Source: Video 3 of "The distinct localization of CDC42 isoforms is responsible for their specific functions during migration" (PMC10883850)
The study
CDC42 is a small G protein involved in cell polarity and migration. Alternative splicing gives a ubiquitous and a brain isoform that differ only in their carboxy-terminal sequence, which includes the lipid-modified CAAX motif. The authors compare the two in primary rat astrocytes and neural precursors, using isoform-specific knockdown, binding assays and imaging of tagged proteins.

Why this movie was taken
It is one of a set filming each tagged isoform in live astrocytes. A confluent layer of primary rat astrocytes was scratched, and wound-border cells were microinjected with plasmid and imaged after a few hours, to keep expression low. This single-panel greyscale movie shows a migrating astrocyte expressing the GFP-tagged brain isoform (printed label "GFP-BrCdc42"), 5 h after wounding. Brightness reports the GFP fusion; there is no other marker. Spinning disk confocal, one frame every 10 s, 20 min in total (printed clock 00:00 to 20:00, min:s). Scale bar 10 µm. The wound direction is not marked.

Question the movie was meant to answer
Where in a migrating astrocyte is the brain isoform of CDC42 found, and does its distribution change over time?

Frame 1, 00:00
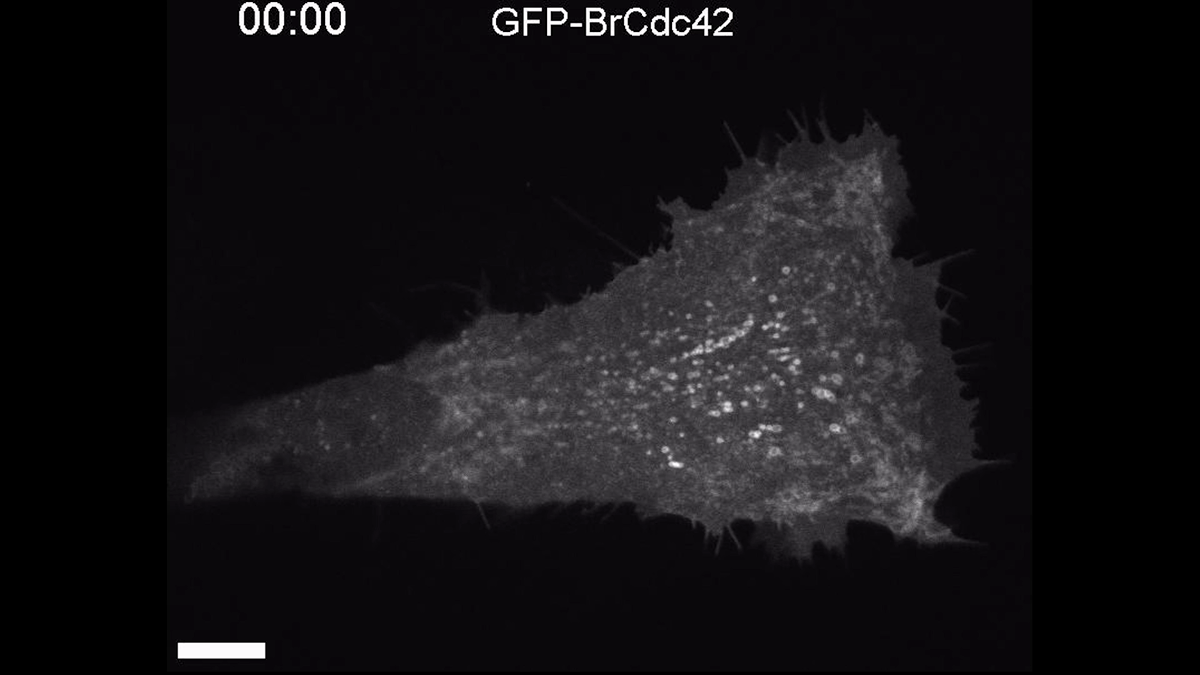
CDC42 works on membranes. A lipid-modified tail anchors it, exchange factors load it with GTP, and RhoGDI can extract it into the cytosol. In scratched astrocyte layers, border cells are known to use CDC42 at the front to recruit Par6-aPKC and orient the centrosome and protrusion toward the wound. The brain isoform differs only in its tail, which in other work can be palmitoylated as well as prenylated, so the tail may decide which membranes it occupies. The movie asks where that is in a moving cell, and whether it changes.

This astrocyte is already polarised, with a narrow rear and a broad, fan-shaped end fringed by thin filopodia, probably its leading side. GFP-BrCdc42 is spread over several pools: a diffuse haze that could be cytosol or plasma membrane, mottled patches behind the front margin, and dozens of vesicles concentrated in the front half of the cell body. Many are hollow rings up to about 1 µm across, so the protein sits on their limiting membrane rather than in the lumen. Their size suggests endosomes or macropinosomes, but no marker confirms this. Some vesicles line up in a row, perhaps along a cytoskeletal track. The thin front margin carries only dim, even signal, with no enriched rim. A smooth, dim oval toward the rear is probably the nucleus.

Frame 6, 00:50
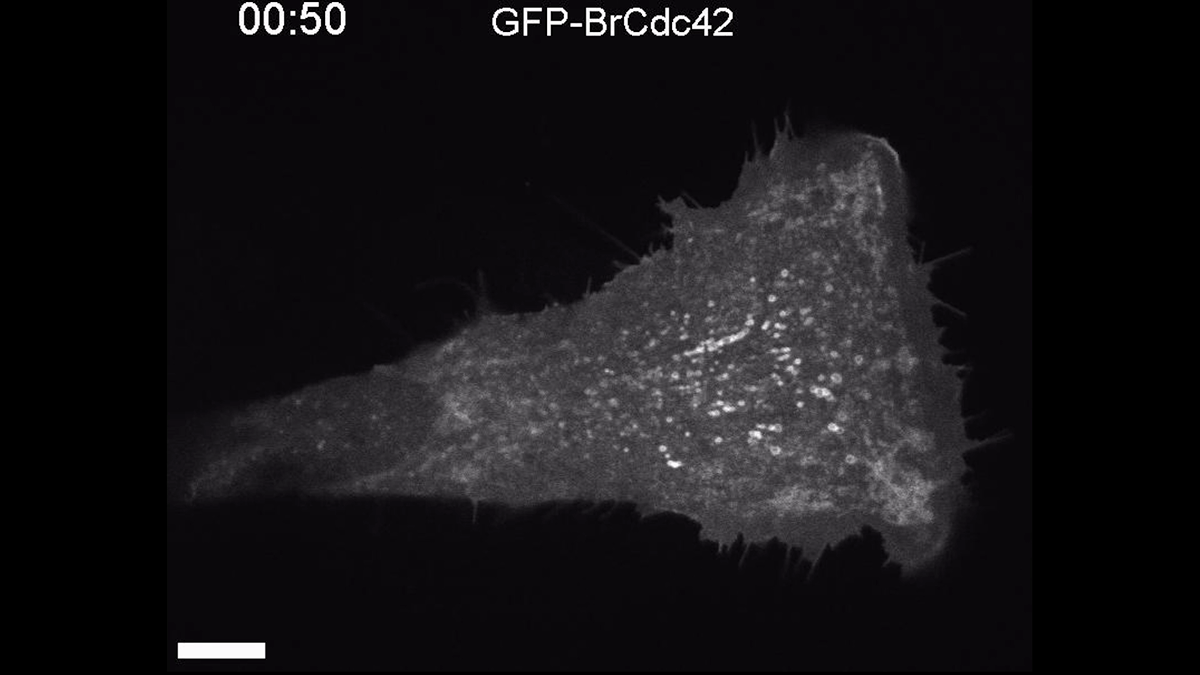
The astrocyte is remodelling its front by local protrusion, while the internal pools of GFP-BrCdc42 stay almost in place. At one front corner, a lamella fills the deep notch beside a pointed extension within about 20-30 s, several micrometres of advance, then becomes smooth-edged and blurred. The opposite corner loses its spikes and rounds up, while the margin between them pulls back slightly in places. This speed fits actin-driven lamellipodia, and the soft contours suggest ruffles lifting off the substrate.

The new lamellae carry the same dim, even signal as the old margin, so protrusion here does not need a visible build-up of this isoform. By 00:50 a thin bright arc borders the rounded corner. It could be local recruitment, but a folded ruffle would also stack membrane and look brighter, and no membrane marker separates the two.

Most large ring vesicles, and the row, hold their positions, with only small shifts, so they are probably tethered or moving slowly. None is seen travelling into the new protrusions.

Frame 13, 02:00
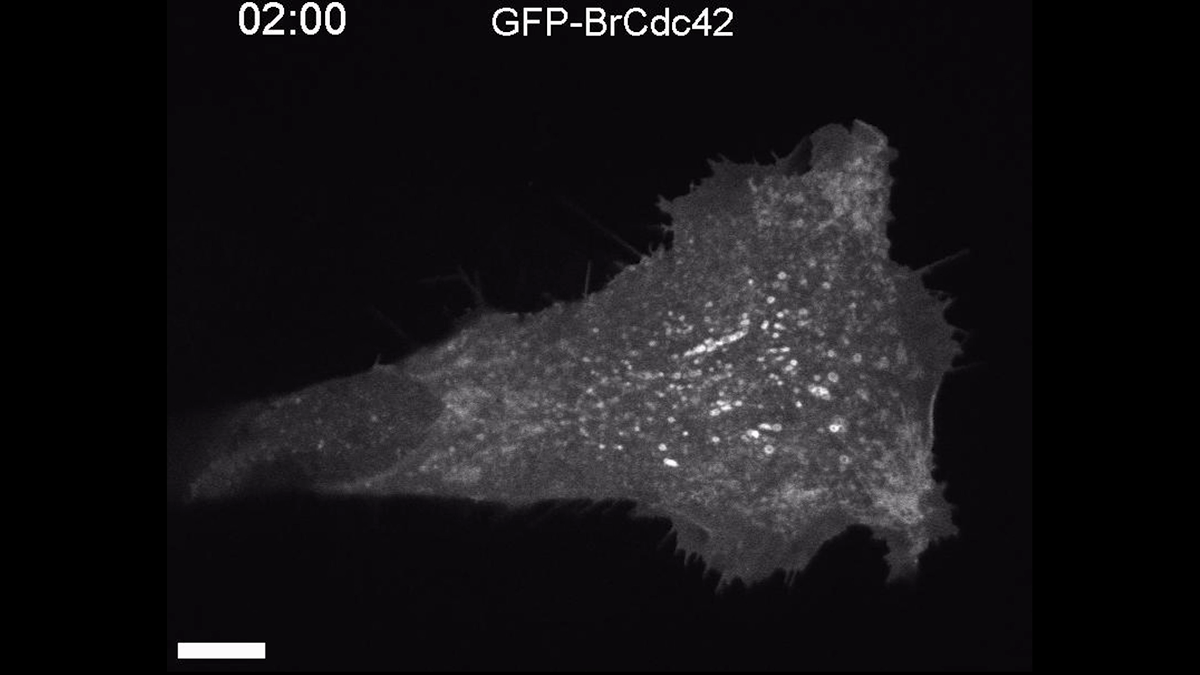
The astrocyte is swapping one set of protrusions for another, and the bright edges of GFP-BrCdc42 appear mainly where membrane pulls back. The blurred lamella at one front corner gains a bright arc at 01:00, then folds back against the mottled patch and has collapsed by 01:20. A flat, pointed extension regrows there by 02:00. From about 01:40, a similar bright line borders the neighbouring front margin where it has withdrawn a few micrometres into a concave edge. Meanwhile, broad lamellae advance several micrometres along both flanks of the fan, filling between spikes, and stay dim and even.

This favours the earlier folding explanation: retraction probably stacks or curls membrane carrying the isoform. Recruitment to retracting edges remains possible.

The ring vesicles and the row again barely move, so the main internal pool persists while the margin turns over. The corner patch is pushed inward and becomes streakier, perhaps as its membranes are compressed.

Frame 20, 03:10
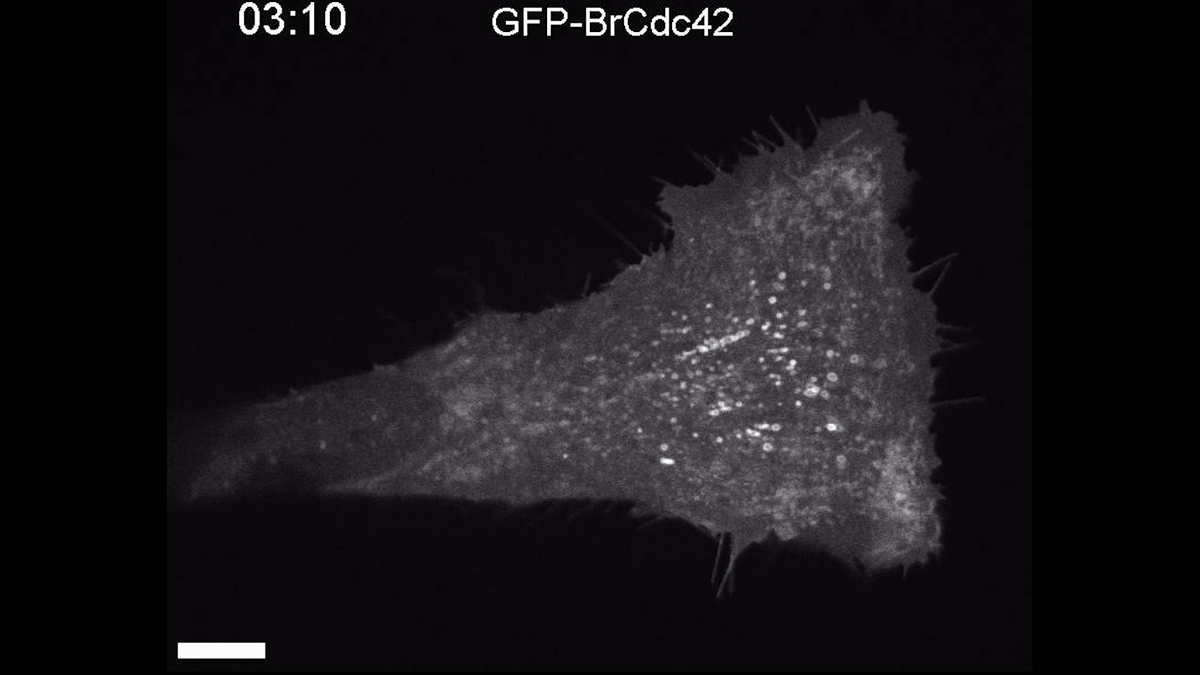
The astrocyte completes another round of retraction and protrusion, and GFP-BrCdc42 again brightens along withdrawing edges rather than advancing ones. Both front corners carry bright lines by 02:40. These fade within about 20-30 s as dim, even lamellae spread past the former edges, so by 03:10 the concave front margin has filled out and straightened. This sequence suits membrane folding up and then flattening again, though brief recruitment before protrusion cannot be excluded.

The broad lamella on one flank withdraws several micrometres by 02:40. It leaves thin, straight strands that are probably retraction fibres, held where adhesions persist. The mid-front bulge also pulls back, leaving its spikes exposed.

The ring vesicles and their row keep the same arrangement, supporting tethering or slow movement over minutes. Fainter puncta and the nuclear outline toward the rear lose definition, but a slight focus change could explain this, so it is not evidence that the isoform has left them.

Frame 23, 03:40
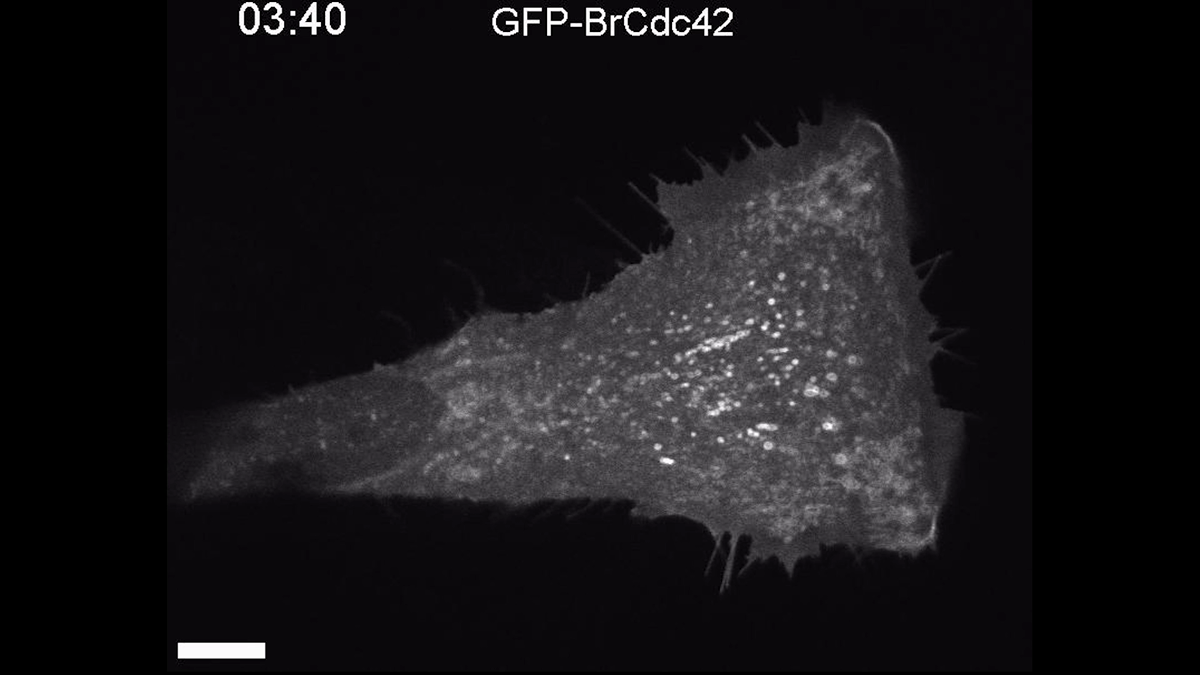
The astrocyte's two front corners go through the same cycle again: membrane lifts, then draws back, and only then does GFP-BrCdc42 form a bright edge. Both corners lose their spikes and turn smooth and blurred at 03:20. Thin arcs appear at 03:30 and sharpen by 03:40, when the corner margins lie about 2 µm inside their former limits. That order strengthens the ruffle-folding reading, although recruitment to curved membrane would look similar.

Meanwhile, a smooth lamella pushes out about 3 µm from the front margin beside one corner, and another fills the adjacent flank. Both stay dim and even, so advance again occurs without visible enrichment.

Behind this corner, the compact patch loosens into a mottled mesh with ring-like profiles, perhaps vesicles or tubules previously crowded or out of focus. Puncta toward the rear sharpen again, supporting the earlier focus explanation rather than loss of the isoform. The large rings and the row stay put.

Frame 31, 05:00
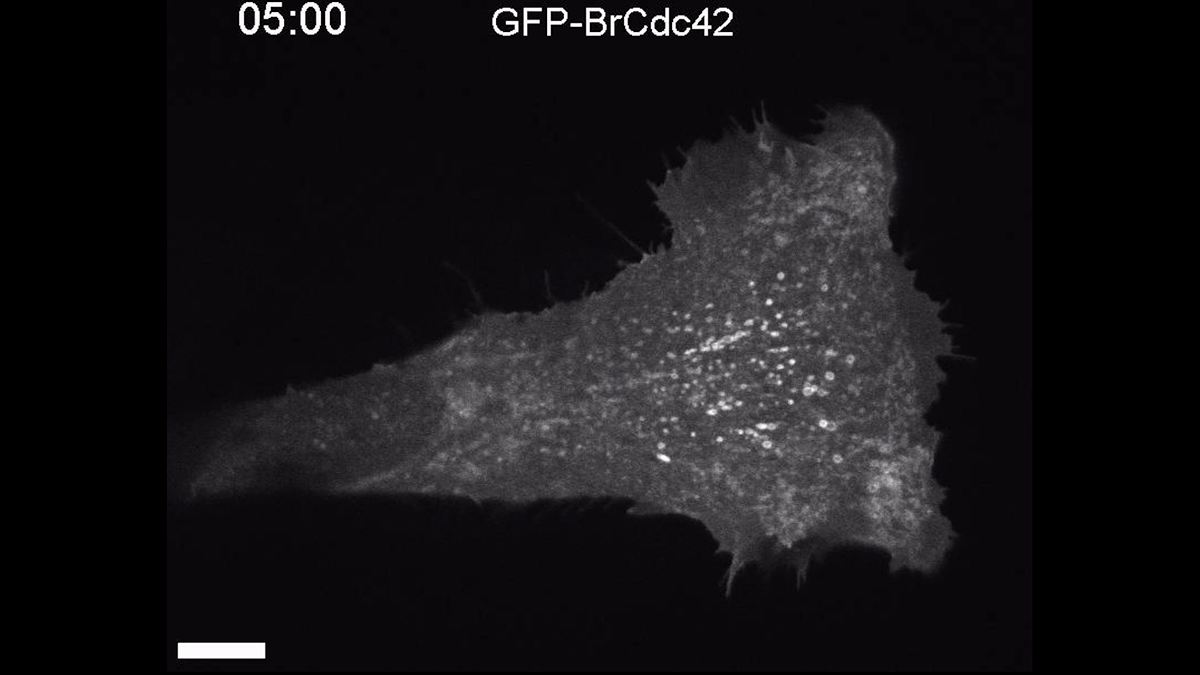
The astrocyte keeps cycling membrane at its front with little net advance, and GFP-BrCdc42 again marks the retraction phase. The smooth lamella that had pushed out beside one front corner blurs, then folds back as a wavy bright line by 04:10. The corner itself spreads a few micrometres as a dim sheet, acquires a bright arc by 04:30, collapses by 04:50 and is regrowing, without an arc, at 05:00. The mid-front meanwhile extends a dim, finely spiked lamella, so neighbouring stretches of margin protrude out of phase, which suggests local rather than cell-wide control. The opposite corner also loses its line and rounds out.

Behind the corner that folded, the mottled patch becomes brighter and more compact, with ring-like profiles. Collapsing ruffles may be crowding or thickening this region, or macropinosomes may be forming there, but no ring can be traced from a fold. The large ring vesicles and their row persist, still apparently independent of the edge cycles.

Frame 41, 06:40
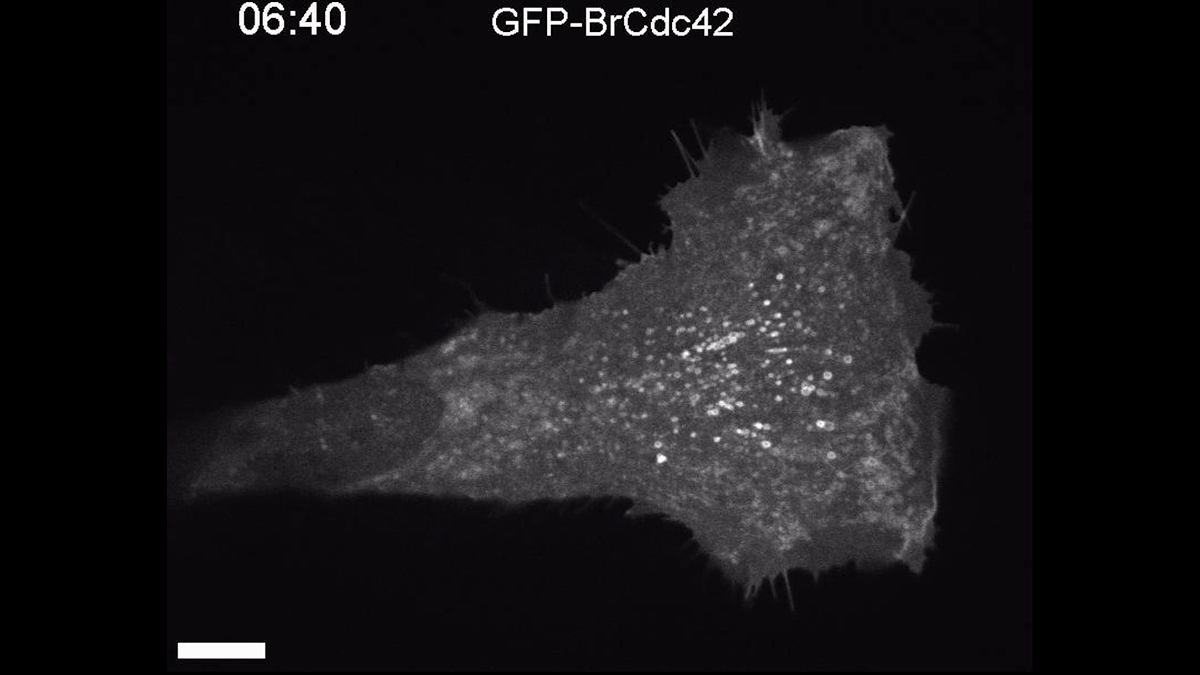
The astrocyte keeps recycling its front membrane on roughly a one-minute rhythm, again with little net advance. The corner beside the mottled patch gains a GFP-BrCdc42 arc at 05:20, pulls in by 05:30, regrows spiked and without an arc by 05:50, then repeats with an arc at 06:20 and withdrawal by 06:40. The far front corner, more than 40 µm away, keeps step in this second round: its blurred lobe of 06:10 gains an arc at 06:20 and collapses by 06:40. Both corners also brightened within about 20 s of each other near 01:00, 02:40 and 03:40, so their timing may be partly shared, perhaps through cell-wide tension, although coincidence is possible.

The neighbouring front margin keeps its own time. A bright line forms at its concave edge by 05:30, then fades and lies behind the margin by 06:10 as dim lamella spreads ahead. By 06:40 curved strands and loops lie several micrometres inside. This suits ruffles folding back and moving rearward. The patch loosens at the same time, but no loop clearly closes into a vesicle.

The ring vesicles stay put; one bright rod among them becomes compact by 05:50, perhaps two vesicles rearranging or one rounding up.

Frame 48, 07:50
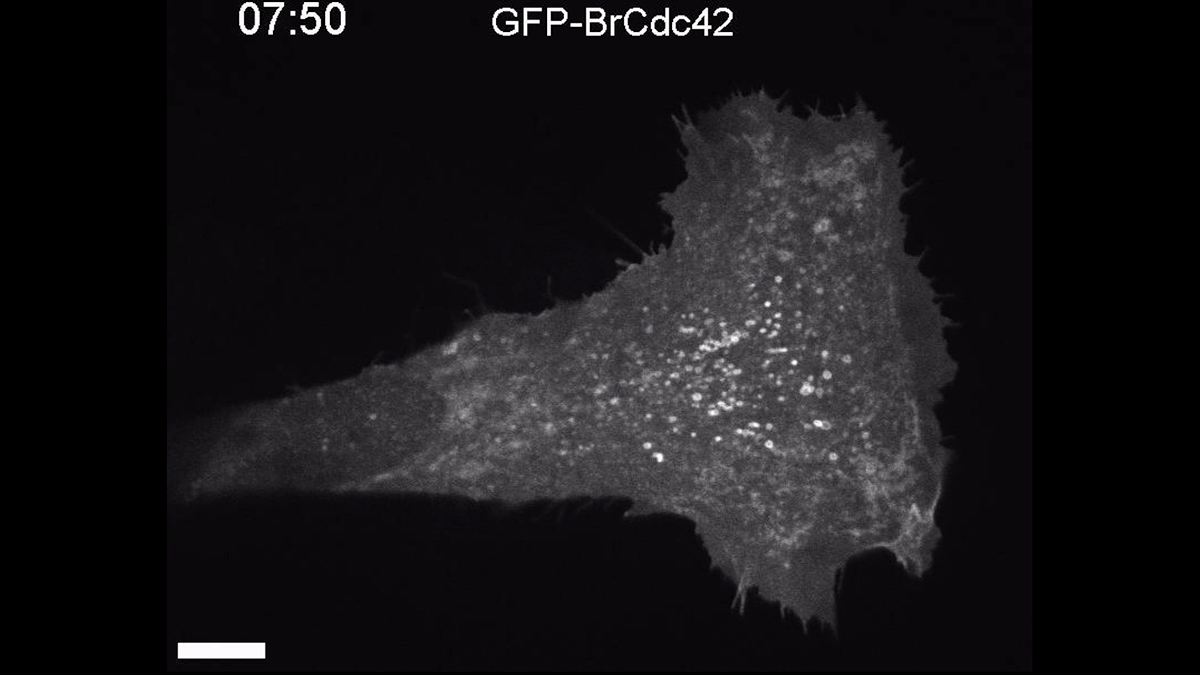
The astrocyte is now extending several parts of its fan together, giving clearer local gain than in earlier cycles. Lamellae fill the mid-front notch by about 4 µm, bridge the spikes at the far front corner, and push about 6 µm outward along the flank beside the mottled patch. All stay as dim as the old margin, so even this larger advance shows no visible GFP-BrCdc42 enrichment.

The neighbouring front margin does the reverse: its thin lamella withdraws onto a sharp bright line by 06:50, which has faded by 07:20 as the patch behind brightens. The patch then loosens, with curved strands again lying inside the margin. This sequence fits folded membrane being drawn inward, though not proven uptake. Meanwhile the adjacent corner separates from the advancing flank and crumples into bright folds by 07:50, a local retraction beside protrusion.

The large rings hold position; their row becomes slightly less regular, so its members can shift without leaving the cluster.

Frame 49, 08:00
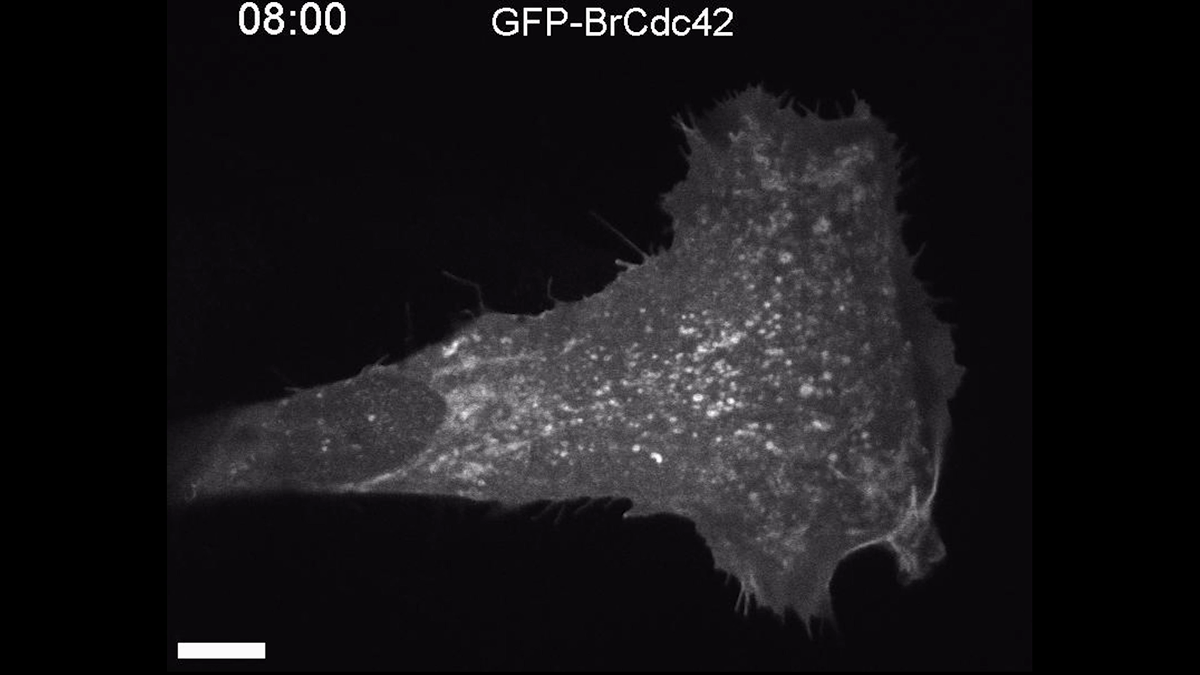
The astrocyte carries a substantial internal pool of GFP-BrCdc42 immediately in front of its nucleus. Mottled membranes and streaks there sharpen and brighten in one 10 s step, while many ring vesicles further forward become blurred, filled-looking spots. That opposite change across the cell points to a focal shift, not recruitment or vesicle filling. The nucleus now has a crisp, rounded front border and a dim interior; the few puncta within its outline could lie above or below it.

This pool may be Golgi or recycling endosomes. In other migrating astrocytes, the Golgi and centrosome lie ahead of the nucleus, matching this cell's apparent polarity, but no marker identifies them here. The earlier view that the front vesicles were the main internal pool needs correcting: it partly reflected the focal plane.

At the front, the crumpled corner keeps its bright folds while a small lobe spreads from it, and the adjoining notch rounds out under a bright rim.

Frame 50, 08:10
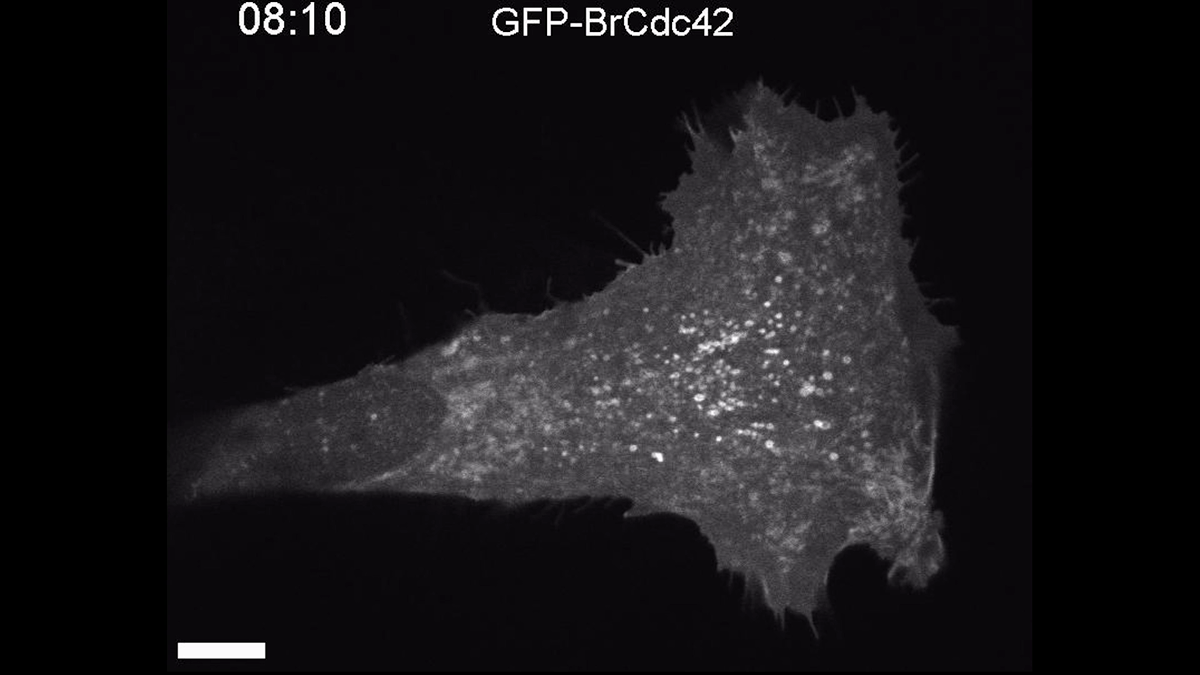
The astrocyte keeps its two internal GFP-BrCdc42 pools at different heights. The front vesicles become sharp, hollow rings again in the same places, while the mottled pool ahead of the nucleus and the nuclear border soften. This reversal within 10 s supports the focal-shift explanation: neither pool has been emptied or refilled, and the isoform still lies on the vesicles' limiting membrane.

At the crumpled corner, the bright rim of the notch and the dense folds give way to a brighter mesh of strands and small loops reaching several micrometres inward, while the outer lobe persists. Ruffled membrane is probably collapsing into the patch, but the focus change could exaggerate its brightening, and no loop is seen sealing into a macropinosome.

The adjacent front lamella partly withdraws, by about 1-3 µm, toward its bright line, again linking the line to retraction. At the opposite corner, the lamella blurs and a notch opens between its spikes, probably as membrane lifts or pulls back.

